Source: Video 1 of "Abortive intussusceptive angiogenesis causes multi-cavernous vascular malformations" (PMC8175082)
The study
The authors co-inject Cas9 mRNA and guide RNAs against ccm2, a gene linked to human cerebral cavernous malformations, into one-cell zebrafish embryos. This makes mosaic animals in which only some cells lose the gene. They then study the blood vessels, including the caudal venous plexus (a venous network in the tail), and the part played by blood flow.

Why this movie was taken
It is part of the basic description of living ccm2 CRISPR embryos. It shows the tail of one such embryo at 2 days post fertilization, in what appears to be colour transmitted light, with no fluorescent marker visible. It is a single panel in side view; the paper's convention is anterior to the left, and the tail tip is at the right. There is no control embryo in the frame. No clock or scale bar is printed, and frame interval, playback speed and scale are not stated. Many of the file's frames are duplicates.

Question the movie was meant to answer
What do the tail vessels of a ccm2 CRISPR embryo look like, and how does blood behave in different parts of the tail?

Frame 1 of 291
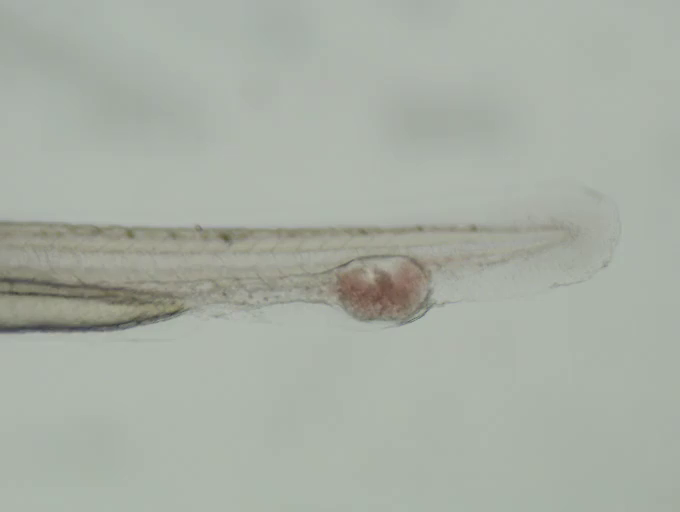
This is the tail of a zebrafish embryo, where blood runs tailward in the dorsal aorta beneath the notochord, turns near the tip and returns through the caudal venous plexus. At this age the plexus is normally a low-pressure mesh of narrow endothelial channels just behind the yolk extension, and it also houses blood-forming cells. In other work, CCM2 acts as an adaptor in endothelial cells that restrains MEKK3 signalling and so limits the flow-responsive factors KLF2 and KLF4; losing it distorts vessel growth and junctions. Because Cas9 cuts ccm2 in only some cells, mutant and normal endothelium probably share these vessels, and the movie asks how blood behaves among them.

The ventral tail vasculature is already grossly abnormal at one site: a rounded, thin-walled chamber bulges beyond the body's ventral outline and is packed with red cells, recognisable by their haemoglobin. The cells fill it unevenly, with a denser mass inside and a paler dorsal pocket, so they may be pooling or clumping. The plexus between chamber and yolk extension holds far less blood, so the defect looks focal, as mosaicism would allow. One frame cannot show whether the blood is moving, or prove that the chamber's wall is endothelial rather than tissue enclosing a haemorrhage.

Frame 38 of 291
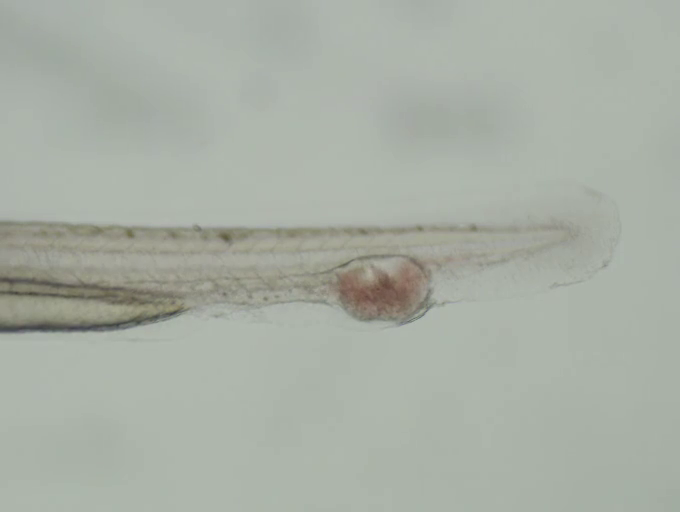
Blood is flowing through the headward half of the chamber and out of it, so the chamber is a perfused part of the venous return and not a sealed pool. Red cells below the pale dorsal cleft shift ventrally, turn headward and leave through the chamber's headward mouth into the plexus toward the yolk extension. They creep in the middle of the chamber, by a little over half a percent of its length between successive distinct images, move nearly twice as fast near the mouth and several times faster in the narrow throat beyond. That acceleration is what a wide cavity emptying into a narrow channel should produce, and it explains why cells are packed inside and sparse outside: they spend much longer in the chamber.

The tailward half behaves differently. Its cells are just as packed, but their fine pattern stays almost unchanged while the headward half's is replaced, so blood there is stagnant or nearly so. Cells also flicker past along the dorsal aorta, headward of the chamber. The flickering edge of the cleft makes it the likeliest place for blood to enter, though no feeding vessel is resolved. The chamber keeps its size, so entry and exit must roughly balance.

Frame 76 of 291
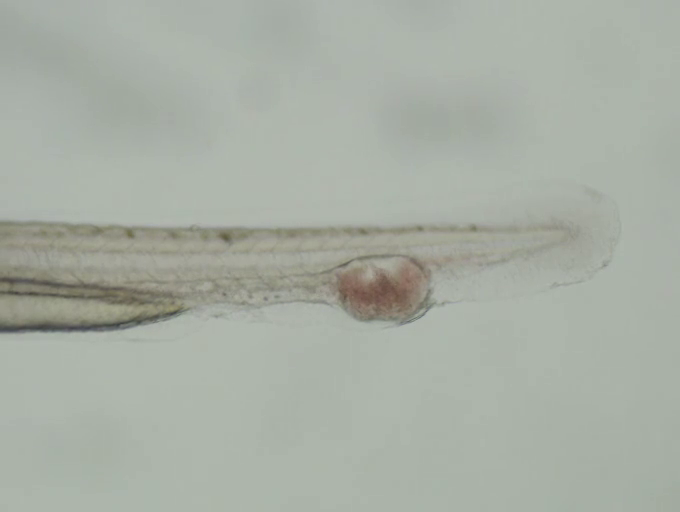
The headward half of the chamber keeps draining into the plexus, and the outflow is uneven in its cell content. Around frames 50 to 62 the throat just outside the mouth turns paler and loses haemoglobin tint as a cell-poor stretch of blood passes, then red cells follow again. Cells inside go on moving headward with the same gain in speed toward the mouth, so the pale stretch probably reflects uneven delivery or release of cells from the packed pool and not a stop in flow.

The central peak beside the pale cleft keeps its height while its edge flickers, so it is a standing shape through which cells pass and not a clump wearing away. The tailward half still holds its cells in place. A haemoglobin tint marks the vessel just tailward of the chamber, but no cell movement can be detected in it; that fits blood trapped on the tip side, although a few fast cells in so faint a vessel could be missed. More tint therefore does not mean more flow here: the pale plexus is the perfused side.

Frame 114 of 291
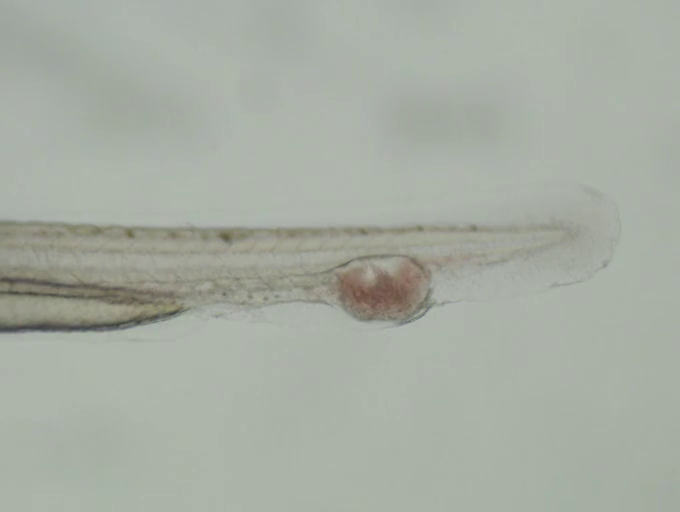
The plexus between the chamber and the yolk extension is carrying brisk venous return toward the head, despite its pale look. Cells leaving the chamber speed up from a creep in its middle to roughly twenty times that pace in the plexus channel, where each crosses about an eighth of a chamber length between successive distinct images. The faint tint of this channel is therefore a sign of cells that are spread out and moving fast. A denser batch of red cells passes through the throat near frame 90, so the supply of cells still varies.

The deeper ventral blood in the headward half also moves headward, only more slowly, so motion is not confined to the dorsal face. In contrast, the tailward half and the tinted vessel beyond it show no displacement. The chamber's size and blood load stay constant, so what enters must balance what leaves. A widened cavity that slows blood in one part and bypasses another would account for the packing without any need for a clot across the whole lumen.

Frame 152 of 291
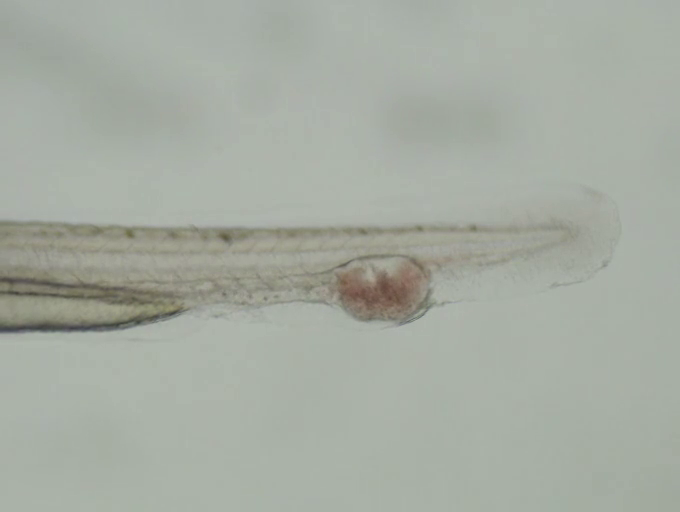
The chamber keeps its two flow regimes: the headward half is continually renewed, while the tailward half holds the same cells. Density patches in the headward half are carried toward the mouth, slowly in the middle and faster as they near it, and cells go on streaming away through the plexus. By now the headward half's fine pattern has been replaced many times over, whereas the tailward half still shows nearly the pattern it had at the start. The change lies close to the tailward side of the central peak.

Two equally packed regions so close together need some reason to behave so differently. One possibility is a partition of endothelium inside the cavity; another is that a single wide lumen has an eddy-free dead end beyond the route from inlet to outlet. In separate 3D recordings of other ccm2 CRISPR embryos, the plexus is split into dilated compartments with endothelial pillars and trapped red cells, which makes a partition plausible here, but unlabelled tissue cannot show it. The pale cleft stays in place and flickers, consistent with blood entering there.

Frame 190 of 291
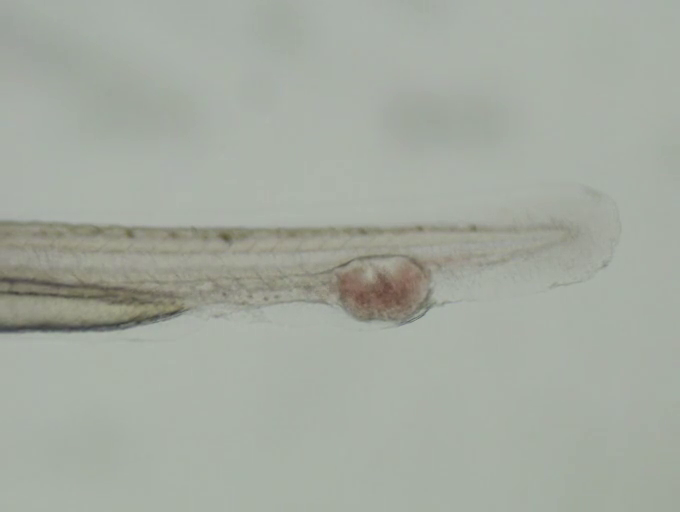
Flow through the headward half of the chamber persists without a change of route: cells move ventrally below the cleft, then headward and out. A denser batch of cells reaches the throat near frame 186, and cells continue along the plexus toward the yolk extension. The tailward half remains motionless by comparison, with its haemoglobin load intact.

The persistence bears on why the dorsal cleft stays poor in cells. It lies at the upstream end of the moving stream and its brightness fluctuates as cells pass, whereas the motionless cells lie on its far side, tailward of the central peak. An inflow that keeps sweeping cells from this spot is therefore a better explanation than settling. Blood flickering past in the dorsal aorta, headward of the chamber, drifts weakly tailward, so one guess is that aortic blood reaches the cavity through a short connection near the cleft instead of first looping through the tail tip. No such vessel is resolved, and an inflow from another plexus branch would look the same.

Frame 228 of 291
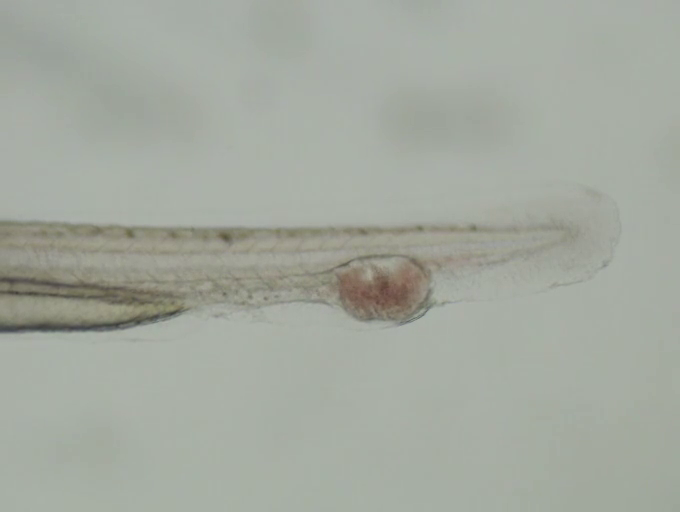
The chamber is a slow segment in a working venous channel, and its outflow continues at much the same pace through this interval. Red cells in the middle still advance headward by roughly half a percent of the chamber's length between distinct images, then accelerate into the throat and plexus. The dark patches inside the pool are groups of cells riding this stream, so their changes of shape and position are transport and not a slow rearrangement of a trapped mass. Cells also gather a little more broadly on the tailward shoulder of the central peak, near the border of the still region.

The wall neither expands nor collapses, so the supply keeps pace with the loss. Faint haemoglobin persists in the vessel tailward of the chamber with no detectable motion, and the tailward half likewise keeps its cells in place. Poor drainage therefore describes the tailward side only. A clot filling the whole chamber and a haemorrhage sealed off from the circulation are both ruled out by the through-flow; a clot or loose aggregate limited to the still half remains possible.

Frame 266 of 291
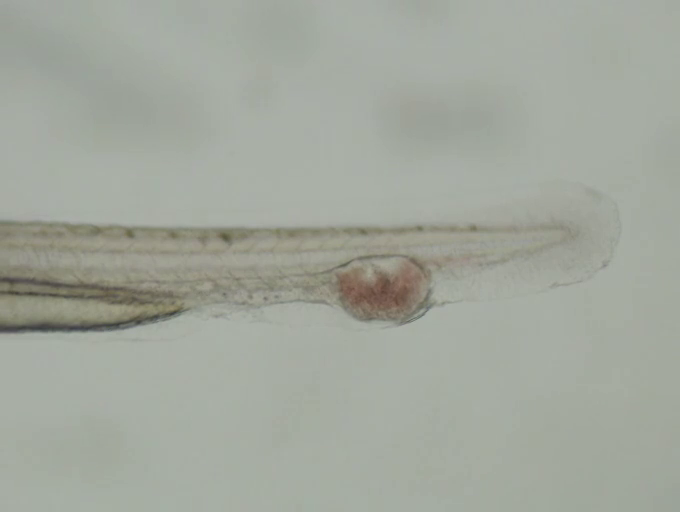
The headward stream goes on renewing the blood in that half of the chamber. Dense groups of cells drift from beneath the central peak toward the mouth and spread as they accelerate, which is why the patch under the peak looks less distinct by the end of the interval. Beyond the mouth, cells pass quickly along the plexus toward the yolk extension.

The chamber's size and total blood load do not change, so this is steady through-flow without net filling or drainage. The tailward half still keeps the arrangement of its cells. Blood that stands still in part of a dilated vein while a stream passes beside it will differ in shear stress from one wall to the next, and endothelium senses shear; normal and mutant cells may therefore face quite different signals within this one cavity. That consequence is an inference, since no flow-responsive reporter is present.

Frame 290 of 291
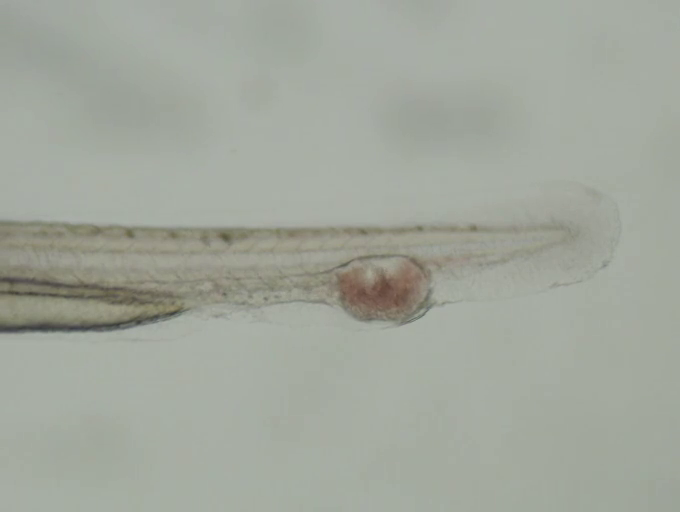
The chamber ends the movie with the same blood load and the same divided flow. Cells in its headward half still move headward and leave through the plexus, with a denser batch in the throat near frame 273, while the tailward half has kept nearly the arrangement of cells it had at the start. The dense patch beneath the central peak is more distinct again, as a new group of cells occupies a stretch that the stream continually refills.

A focal venous dilation with through-flow on one side and stasis on the other fits these observations better than a sealed haemorrhage or one solid clot. Mosaic loss of ccm2 in endothelium probably caused it: in other work about 30% of such embryos form cavernomas of the caudal venous plexus by 2 days, and slowing the heart and its flow prevents them (PMC11849999). Flow thus seems to be needed for the lesion to form, and the stasis seen here is more likely its consequence, although this movie shows neither the origin nor the mutant cells. Endothelial labelling and a control would be needed to see the wall and any partition.

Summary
Blood in the zebrafish tail normally runs tailward in the dorsal aorta and returns headward through the caudal venous plexus. In this ccm2 CRISPR embryo at 2 days, one ventral site in the plexus region is a rounded chamber packed with red cells, already present at frame 1. Time is known only by frame number, and about half the frames are duplicates.

From frames 1 to 290 the chamber keeps its size and blood load, but it is perfused on one side. Red cells in its headward half move ventrally below a pale dorsal cleft, then headward, and leave through the headward mouth. They creep in the middle, at about 0.6% of the chamber's length per distinct image, reach about 5% in the throat, and run at about 12% in the plexus toward the yolk extension. Cells in the tailward half barely move, and the tinted vessel just beyond shows no detectable motion. Cell-poor and cell-rich stretches pass the throat (pale near frames 50 to 62, dense near frame 90), but the flow pattern is steady. A focal venous dilation that holds back blood fits this better than a clot filling the lumen or a sealed haemorrhage. Mosaic loss of CCM2 in endothelium probably caused it, but its formation was not filmed.

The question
The movie answers both parts. The tail vessels show one focal, blood-filled dilation, while the body axis looks largely intact (clear in frame 1, unchanged in frame 290). Blood behaves differently by region. Headward of the chamber it circulates: cells stream headward in the plexus, and cells flicker past in the dorsal aorta, with weaker evidence that they go tailward. Inside the headward half it flows slowly, and in the tailward half it is nearly stagnant: the fine pattern of cells there is largely kept from start to end, while that of the headward half is replaced. Colour is a poor guide to flow, since the pale plexus is moving and the packed, darker blood is slow. In the faint vessels toward the tail tip no movement can be detected, but sparse fast cells could be missed. The wall's identity and the mutant cells are not shown, and there is no control in this movie. Separate 3D recordings show a slender ventral vein with few red cells in a control embryo, and dilated compartments with endothelial pillars and accumulated red cells in ccm2 CRISPR embryos.

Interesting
1. Moving and still blood lie side by side, with the change close to the tailward side of the central peak. An internal endothelial partition could shelter the still half, or it may be a dead end beyond the route from inlet to outlet. The contrast in motion is well supported; its cause is a guess. Confocal imaging of labelled endothelium and red cells, with a plasma tracer, would separate these.

2. The pale cleft lies at the upstream end of the stream and its brightness fluctuates, so blood probably enters there. It could come from the aorta by a short connection, leaving the tail tip bypassed, or from another plexus branch. I have moderate confidence in an inlet and low confidence in its source. High-speed tracking of labelled red cells, with the aorta in focus, would show it.

3. Flow seems to be needed for such lesions: in other work about 30% of ccm2 CRISPR embryos form plexus cavernomas, and slowing the heart and its flow prevents them (PMC11849999). Yet part of this lesion is nearly still. Flow may start the dilation and stasis may follow, or clustered mutant cells may set the site. Lineage-marked mosaics filmed from before dilation, with and without flow, would test the order.

